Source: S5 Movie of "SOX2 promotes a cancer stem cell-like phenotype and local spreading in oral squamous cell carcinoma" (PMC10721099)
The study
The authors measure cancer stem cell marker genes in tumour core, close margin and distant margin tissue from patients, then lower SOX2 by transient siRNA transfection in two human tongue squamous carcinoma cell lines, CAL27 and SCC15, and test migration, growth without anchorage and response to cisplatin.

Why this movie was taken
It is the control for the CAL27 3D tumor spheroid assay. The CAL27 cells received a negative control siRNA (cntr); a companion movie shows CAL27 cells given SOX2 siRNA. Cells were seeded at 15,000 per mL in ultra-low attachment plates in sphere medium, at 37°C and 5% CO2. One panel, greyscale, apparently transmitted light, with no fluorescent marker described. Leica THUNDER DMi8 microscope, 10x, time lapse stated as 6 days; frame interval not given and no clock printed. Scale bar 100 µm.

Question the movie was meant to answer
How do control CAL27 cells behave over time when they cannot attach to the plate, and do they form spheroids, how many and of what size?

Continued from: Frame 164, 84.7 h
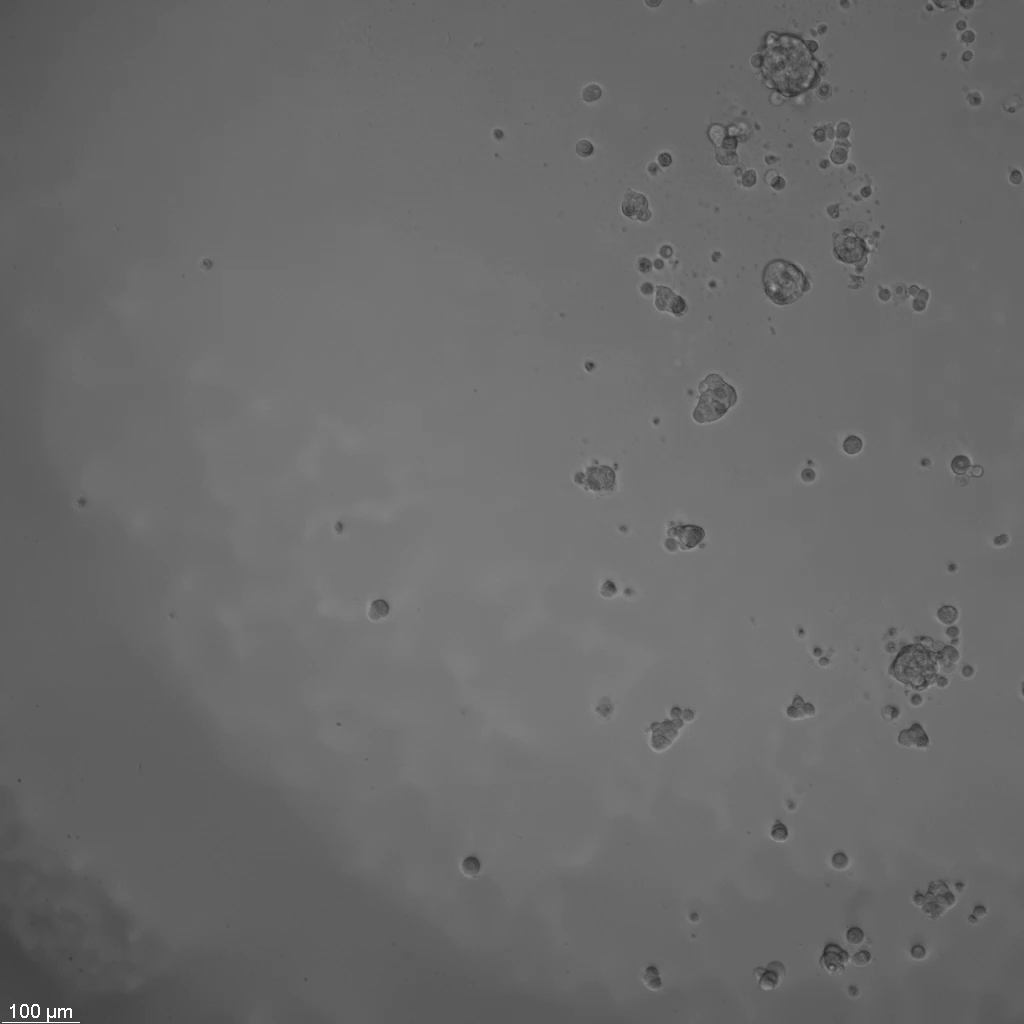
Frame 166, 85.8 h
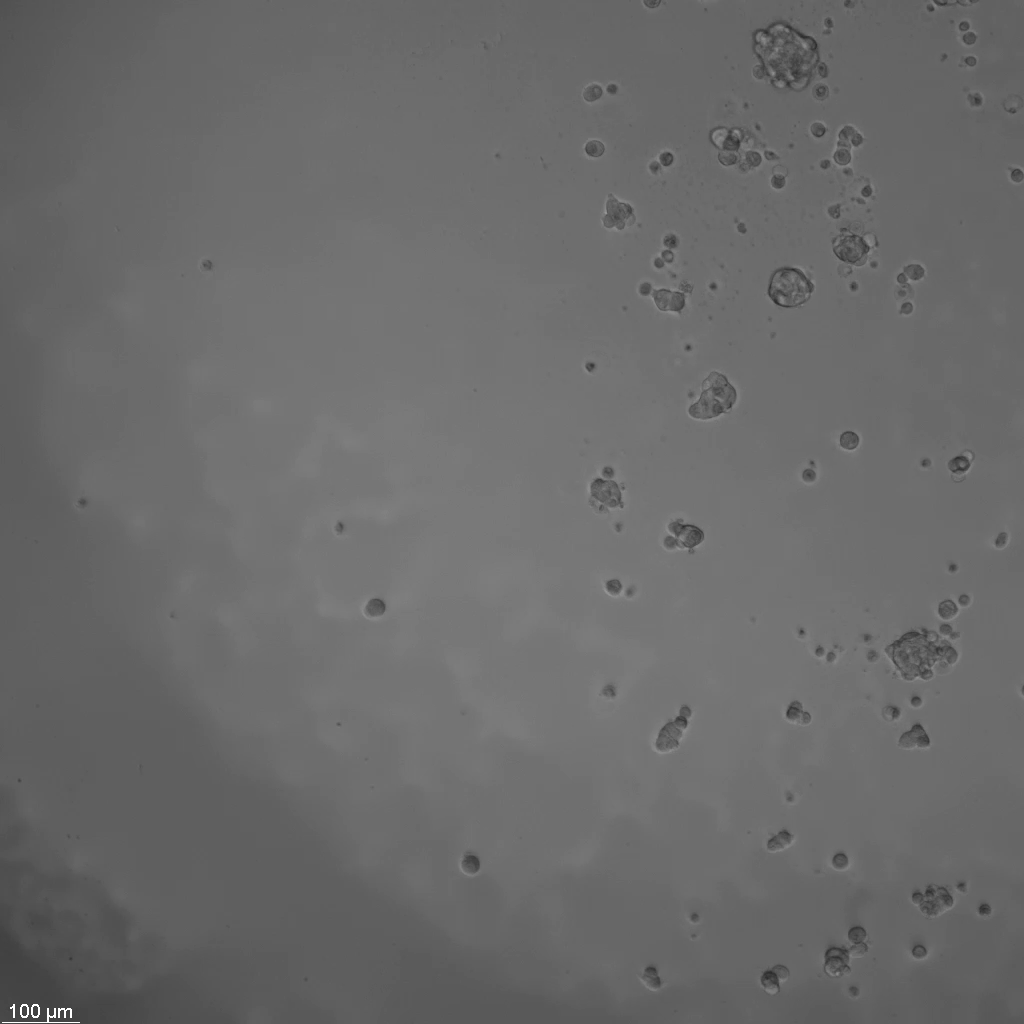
The CAL27 cells are still tightening some groups and loosening others, with no sign of net growth within this hour. The lobed column low in the field drew into a smoother oval with a two-cell tail, while the small cluster high on the sparse side looked round at 85.3 h, then bulged into several lobes by 85.8 h. A small dark body became a lobed row, by unfolding or turning side-on. Local differences in cortical tension could explain these opposite changes.

The lower large spheroid has drawn its side neighbours into closer contact, but their outlines remain separate: capture without integration. The fused spheroid, about 85 µm, bulges more at its rim, and the two-lobed one keeps its cleft.

The daughter pair on the sparse side still had two unequal lobes at 85.3 h and was round by 85.8 h. Two sister cells changing how tightly they press together would explain this; a single cell drawing back a large bleb remains possible. A small body now beside another single cell drifted there, so this new pair is not a division.

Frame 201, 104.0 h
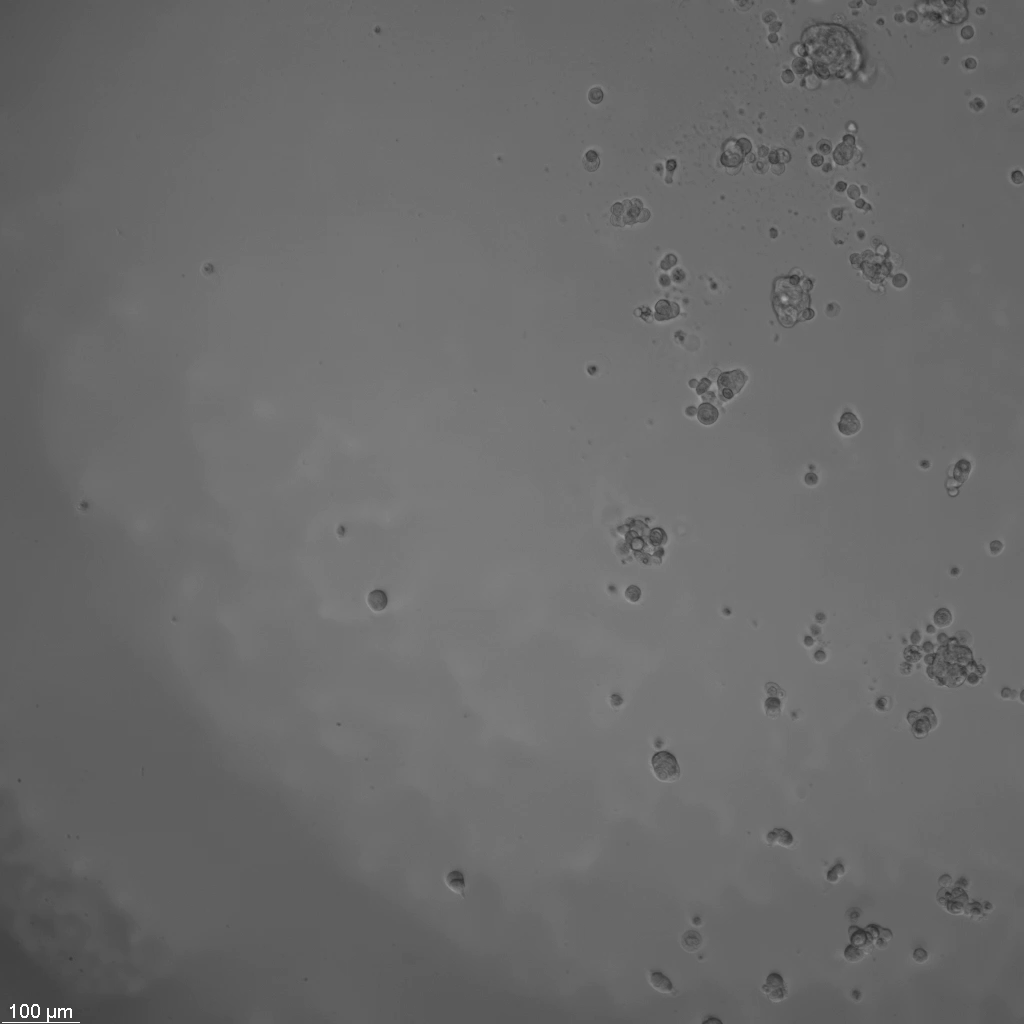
At least one CAL27 cell has found something to grip, despite the low-attachment surface. An isolated round cell low in the field elongated from about 96 h into a flat, faint, ragged-edged cell through 99.8 h, so it had probably attached and spread. It was round again at 100.9-102.4 h, turned ragged at 103.5 h and is now two-lobed; mitotic rounding and division fit, but simple retraction and blebbing are possible.

Meeting and compacting prove to be separate steps. Two small clusters were still apart at 97.7 h and had joined by 100.9 h, yet remain an open rosette of rounded cells, some pale and thin-rimmed. Weak cadherin contacts, stiff cortices or failing cells could each prevent compaction. In contrast, the former column low in the field closed into an oval by 94.6 h and has largely stayed so, about 35 by 43 µm.

Larger bodies are loosening. The two-lobed spheroid came apart from about 97.7 h into a lobed mass, a round body and several small cells, so its cleft was probably a weak junction. The lower spheroid tightened around 94.6-97.7 h, then broke into bulging cells again. The previously smooth spheroid is now angular, with a pale interior. The fused spheroid regained a smooth rim on one side but stays near 80 µm.

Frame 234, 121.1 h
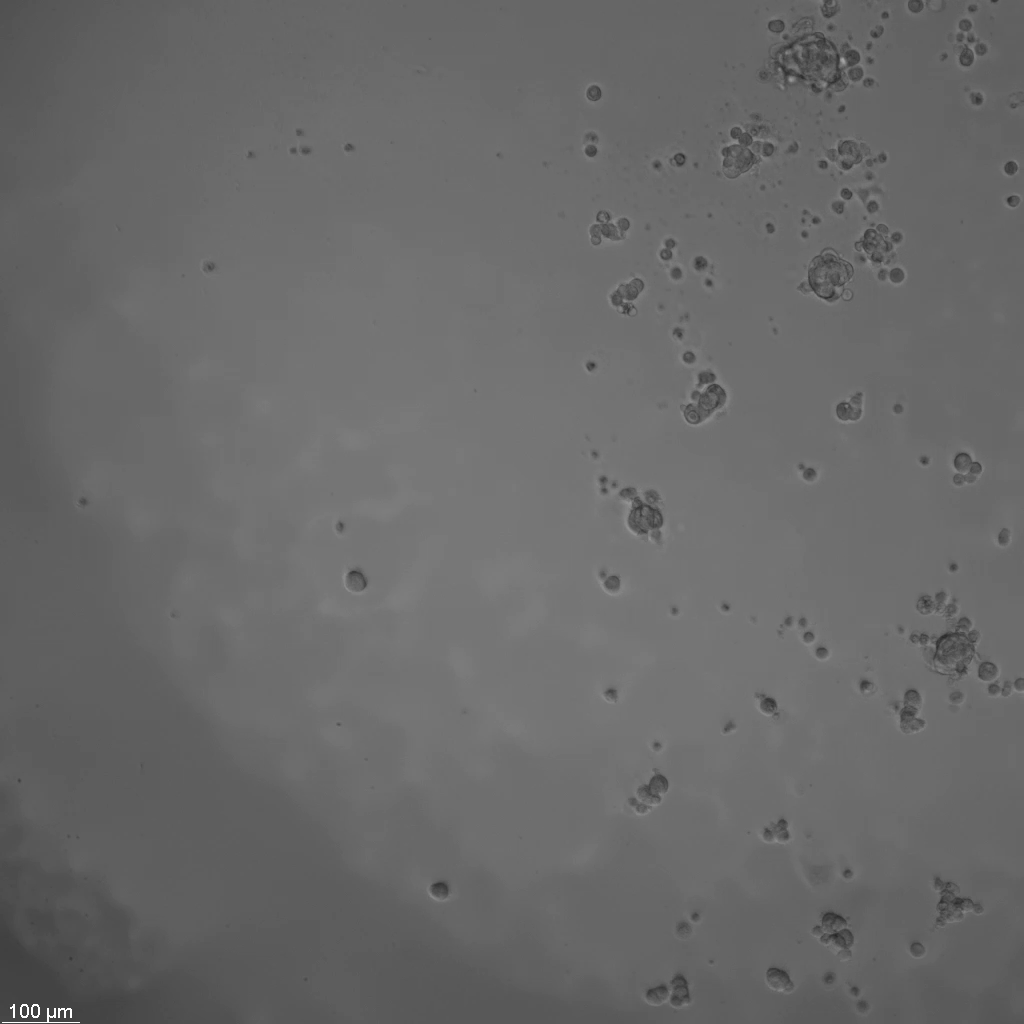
Attachment is now part of this culture. The low, isolated cell that had gone two-lobed spread again from about 105 h and has lain as a broad, thin, faint sheet roughly 40-50 µm across since about 107 h; if it divided, the daughters share this area. In the upper field, a rosette put out a process over 50 µm long by 113.3 h. A spindle-shaped cell emerged along it by 116.4 h, left the rosette by about 118 h and now lies flattened between two single cells. Movement like this needs traction, so the coating probably failed locally or cells laid down matrix. Drift is therefore not the only way cells travel, and leaving a cluster can be active.

The CAL27 cells can also compact late: the open rosette formed by two joined clusters drew into a dense core by about 115 h, roughly 45 µm across, so its cells were slow to tighten rather than unable. Durability is limited, however: the compact oval grew lumpy from about 110 h, then opened between 118.5 and 121.1 h. Low in the field, a rosette became angular and ragged.

The lower spheroid has a rounder core, now near 50 µm, with a thin, pale fringe that may also be flattened cells or damaged ones. The angular spheroid rounded but carries pale domes, and the fused one, about 85 by 65 µm, has a ragged edge.

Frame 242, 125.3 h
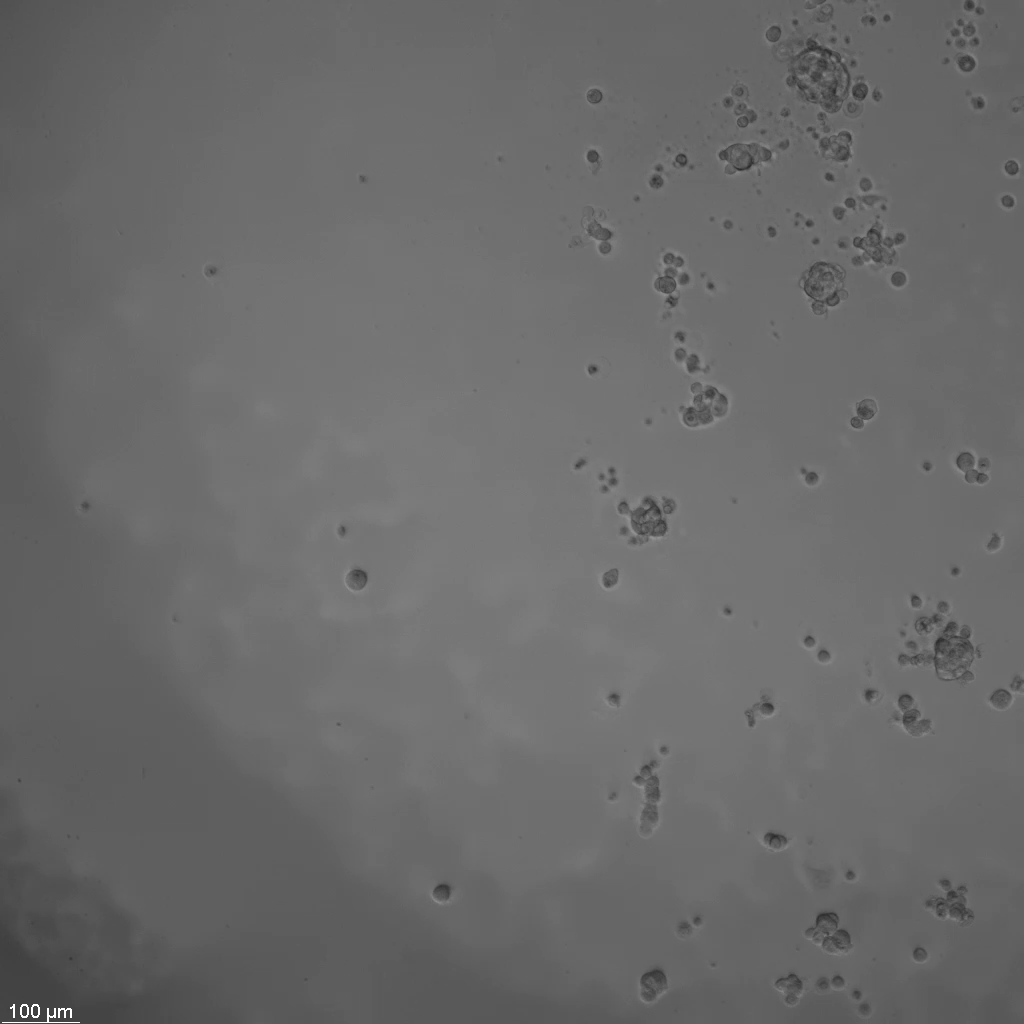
The CAL27 spheroids are reshaping, and the large ones now tighten as smaller groups open. The fused spheroid has rounded to about 80 µm with a less ragged rim, and the spheroid with pale domes has become a rounder body near 55 µm, keeping a few cells at its edge. Renewed cortical tension would fit, though rotation could hide the domes. Meanwhile the flat cell low in the field stays spread, and the former spindle cell still lies flattened beside single cells, so attachment is sustained for hours and is not a brief contact.

The core that compacted late lost its smooth outline by about 123 h and is now a knot of bulging cells, so slow tightening did not make it stable. Another cluster unfolded into a beaded column roughly 90-100 µm long, and a third drifted up to neighbouring cells by about 122.7 h without compacting with them.

The angular, ragged rosette low in the field again shows distinct rounded bodies, so it is not mostly dying. Death looks likelier in a small upper cluster, where some cells have turned pale and ghostlike beside denser ones, though swelling that reverses has been seen here before.

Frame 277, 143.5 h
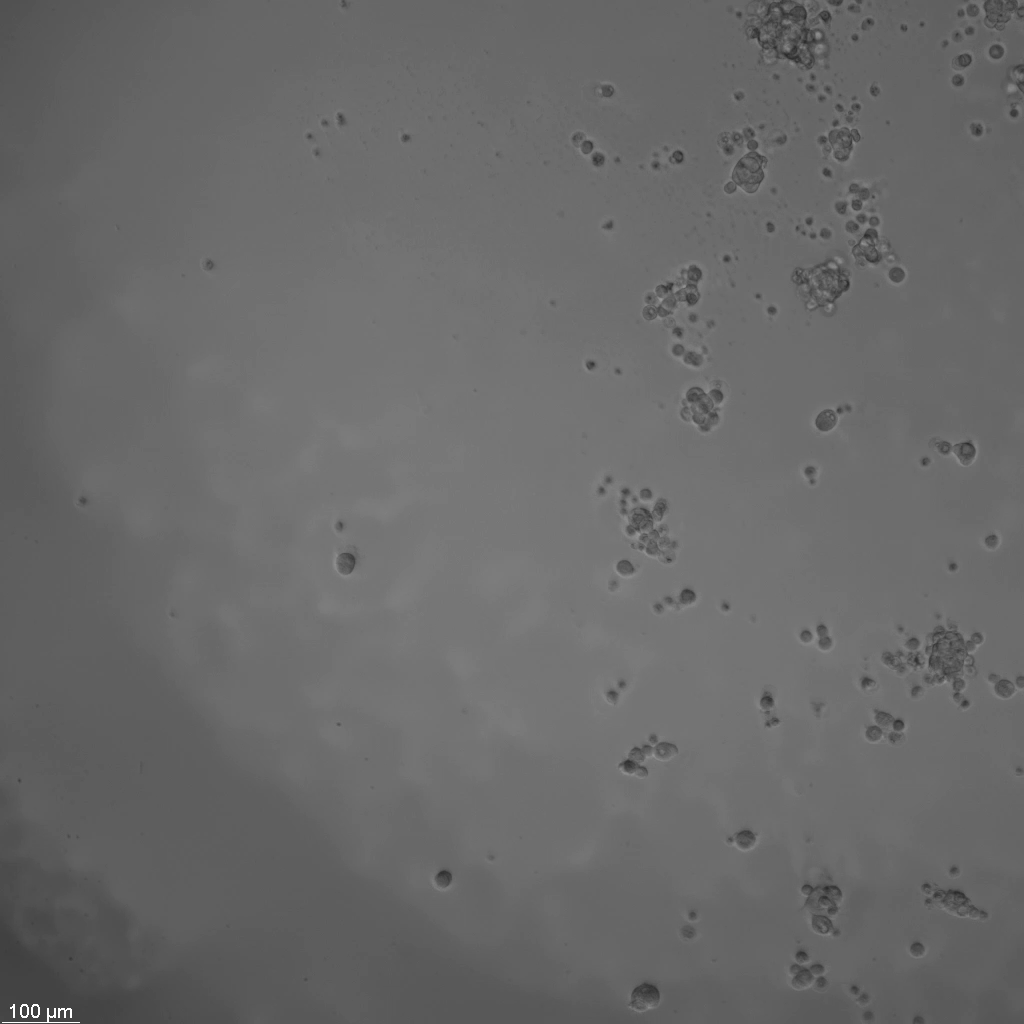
Attached and floating CAL27 cells now meet. The flat cell low in the field extended a process toward a rosette from about 130 h, and by 134-140 h the rosette had come up onto it and now sits over its sheet. Protrusion, cadherin contact and pulling would explain this, with drift as an alternative.

The large spheroids have loosened again, so their tightening at 125.3 h was temporary. The lower one broke into bulging cells by 131.5 h and, despite a brief rounder core near 137 h, ends knobbly and ringed by small bodies. The spheroid that had shed its pale domes stayed round until about 131.5 h, then became ragged by 137 h. The fused one drifted partly out of view, also knobbly. The late-compacting core has largely opened. Weakening cadherin contacts or dying surface cells would fit.

One body that had enlarged showed two overlapping outlines from about 136.7 h and stands as a doublet from 139.8 h; an earlier division or an overlapping pair swinging apart could explain it.

Near day 6 the largest spheroids have not clearly grown, but the culture may have. Cell-covered area in this field is about 1.4-1.7 times its value at 12-20 h. Loosening, spreading and cells drifting in all contribute, yet the isolated dividing cell enlarged on its own, so some growth is real.

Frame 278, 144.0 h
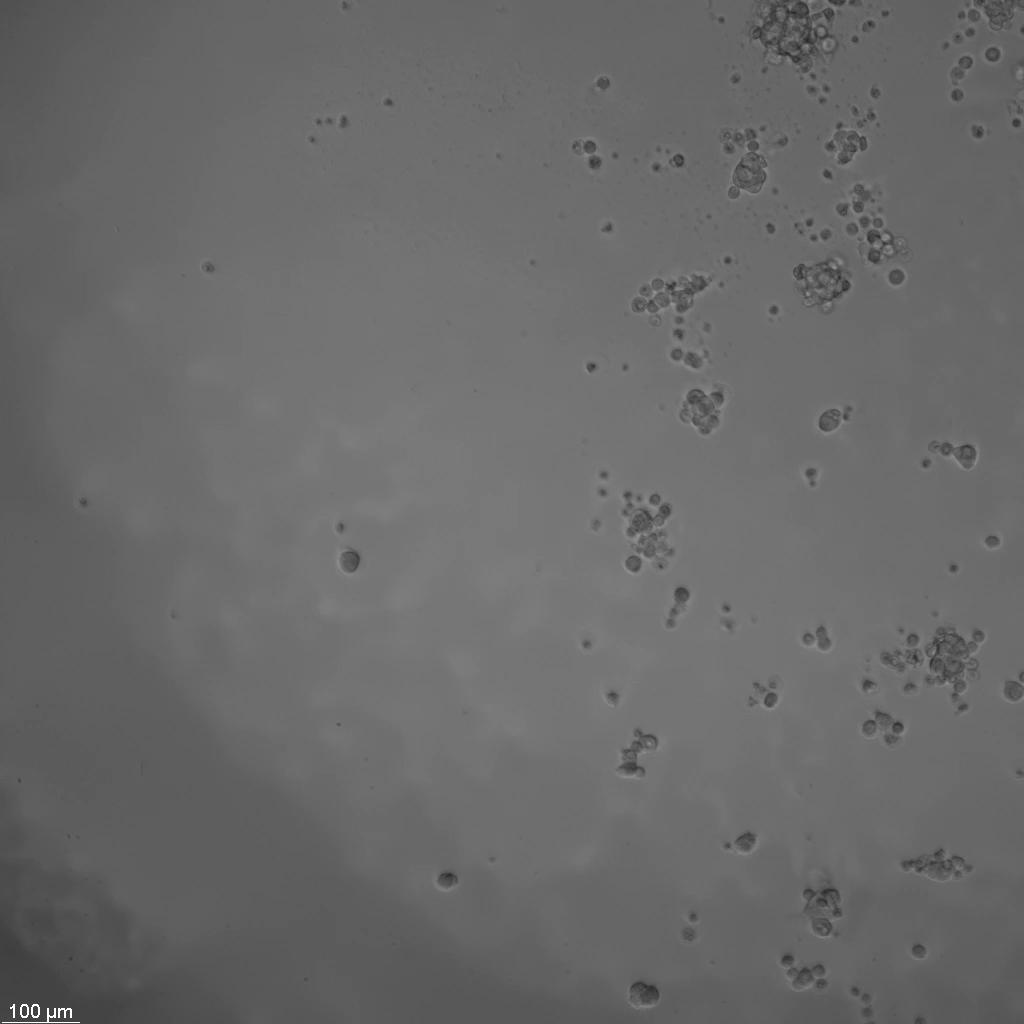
The CAL27 cells end day 6 still rearranging, with no late step toward stable spheroids. Within half an hour, the round body lowest in the field became two-lobed and an isolated cell gained a lobe. Division, blebbing or rotation could explain either, and neither has lasted long enough to tell. A chain bent more tightly as its oval end cell rounded, and a single cell came up against the loose core without compacting into it. The elongated ragged cluster drifted about 45-50 µm and now shows separate rounded cells, so part of its raggedness was probably its viewing angle. The rosette low in the field remains on the flat, attached cell, so this group is no longer floating freely.

The lower spheroid remains a core of 50-60 µm, with bulging cells and pale, thin-rimmed bodies at its edge. Pale bodies also lie beside two smaller groups, consistent with swelling or continuing cell loss.

These control cells therefore form a handful of aggregates, the few largest about 50-80 µm, among many small, loose groups. Cell-cell adhesion persists, a few cells divide and at least one grew, but the largest spheroids gained no clear size. Whether gain exceeds loss in the whole field cannot be settled from projected area alone.

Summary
CAL27 cells deprived of matrix grip rely on each other. Cadherin contacts probably join them and cortical actomyosin tension rounds the group, though neither was labelled. At 0 h the cells were round, in loose rafts, pairs and singles. By 18 h the rafts had compacted into about a dozen smooth aggregates, and two large ones fused within about 1.5 h (18.2-19.8 h) into a spheroid of roughly 80 µm. Capture of neighbours followed until about 26 h.

From about 31 h the small clusters loosened, then repeatedly closed and reopened; the large lower spheroid bulged by 50 h and later took in and released cells. Two isolated cells divided at 57-59 h, so loss of anchorage did not stop the cycle everywhere, while other cells turned ghostlike, consistent with lysis. From about 96 h at least one cell flattened on the plate, and another left a rosette as a spindle at about 113-118 h. Loosening increasingly prevailed after about 97 h, despite late compactions near 115 and 125 h. By 144 h most large aggregates were knobbly and ringed by loose cells. The largest had gained no clear size.

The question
Partly answered. Control CAL27 cells do form spheroids without attachment, mainly by gathering and merging. At 36.9 h this field holds roughly four or five compact bodies of about 50-80 µm, plus many smaller clusters, pairs and singles. At 61.9 and 85.8 h the largest remain near 60 and 80 µm. At 144.0 h several aggregates of about 45-80 µm persist, but most are loose, and the largest is partly out of view.

Cell-covered area rose about 1.4-1.7 times between 12-20 h and 137 h. Loosening, spreading and drift into view add to this, so it does not measure growth, but it means net growth of the culture cannot be excluded. Counts are approximate: groups drift, and this is one field. The initial rafts mean spheroid number does not measure clonal, stem-like growth; in MCF7 sphere assays aggregation likewise confounds the count (PMC7865010). This movie alone cannot show what SOX2 does.

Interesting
1. Some cells attach although the plate should prevent it. One low in the field flattened at 96-100 h, rounded, became two-lobed at 104 h, then spread from 105 h; a rosette came to sit on it by 134-140 h. Confidence is high that it spread, low on why: a gap in the coating, or matrix made by the cells. Staining fibronectin and paxillin, or fresh coated wells, would test this. It matters because late spheroids are then not fully anchorage-free.

2. One isolated cell on the sparse side grew from about 17 to 23 µm, then divided at 57-58 h. Its daughters closed into one outline by 66 h, showed two lobes at about 82-85 h, and measured about 28 µm at 144.0 h. Two compacted sisters that kept growing is the likeliest reading; fusion into a binucleate cell is possible. Nuclear and membrane reporters would decide.

3. Aggregates lose cohesion late: smooth at 36.9 h, mostly knobbly by 144.0 h. Junctions may weaken, surface cells may die, or cells may crawl out, as the spindle cell did. Imaging E-cadherin and a caspase reporter together, with medium renewal as a test of depletion, would separate these.

4. Pale, swollen bodies do not share one fate: one on a cluster regained texture by 47.8 h, while others became lasting ghosts. Propidium iodide and annexin V during time lapse would separate reversible swelling from death.

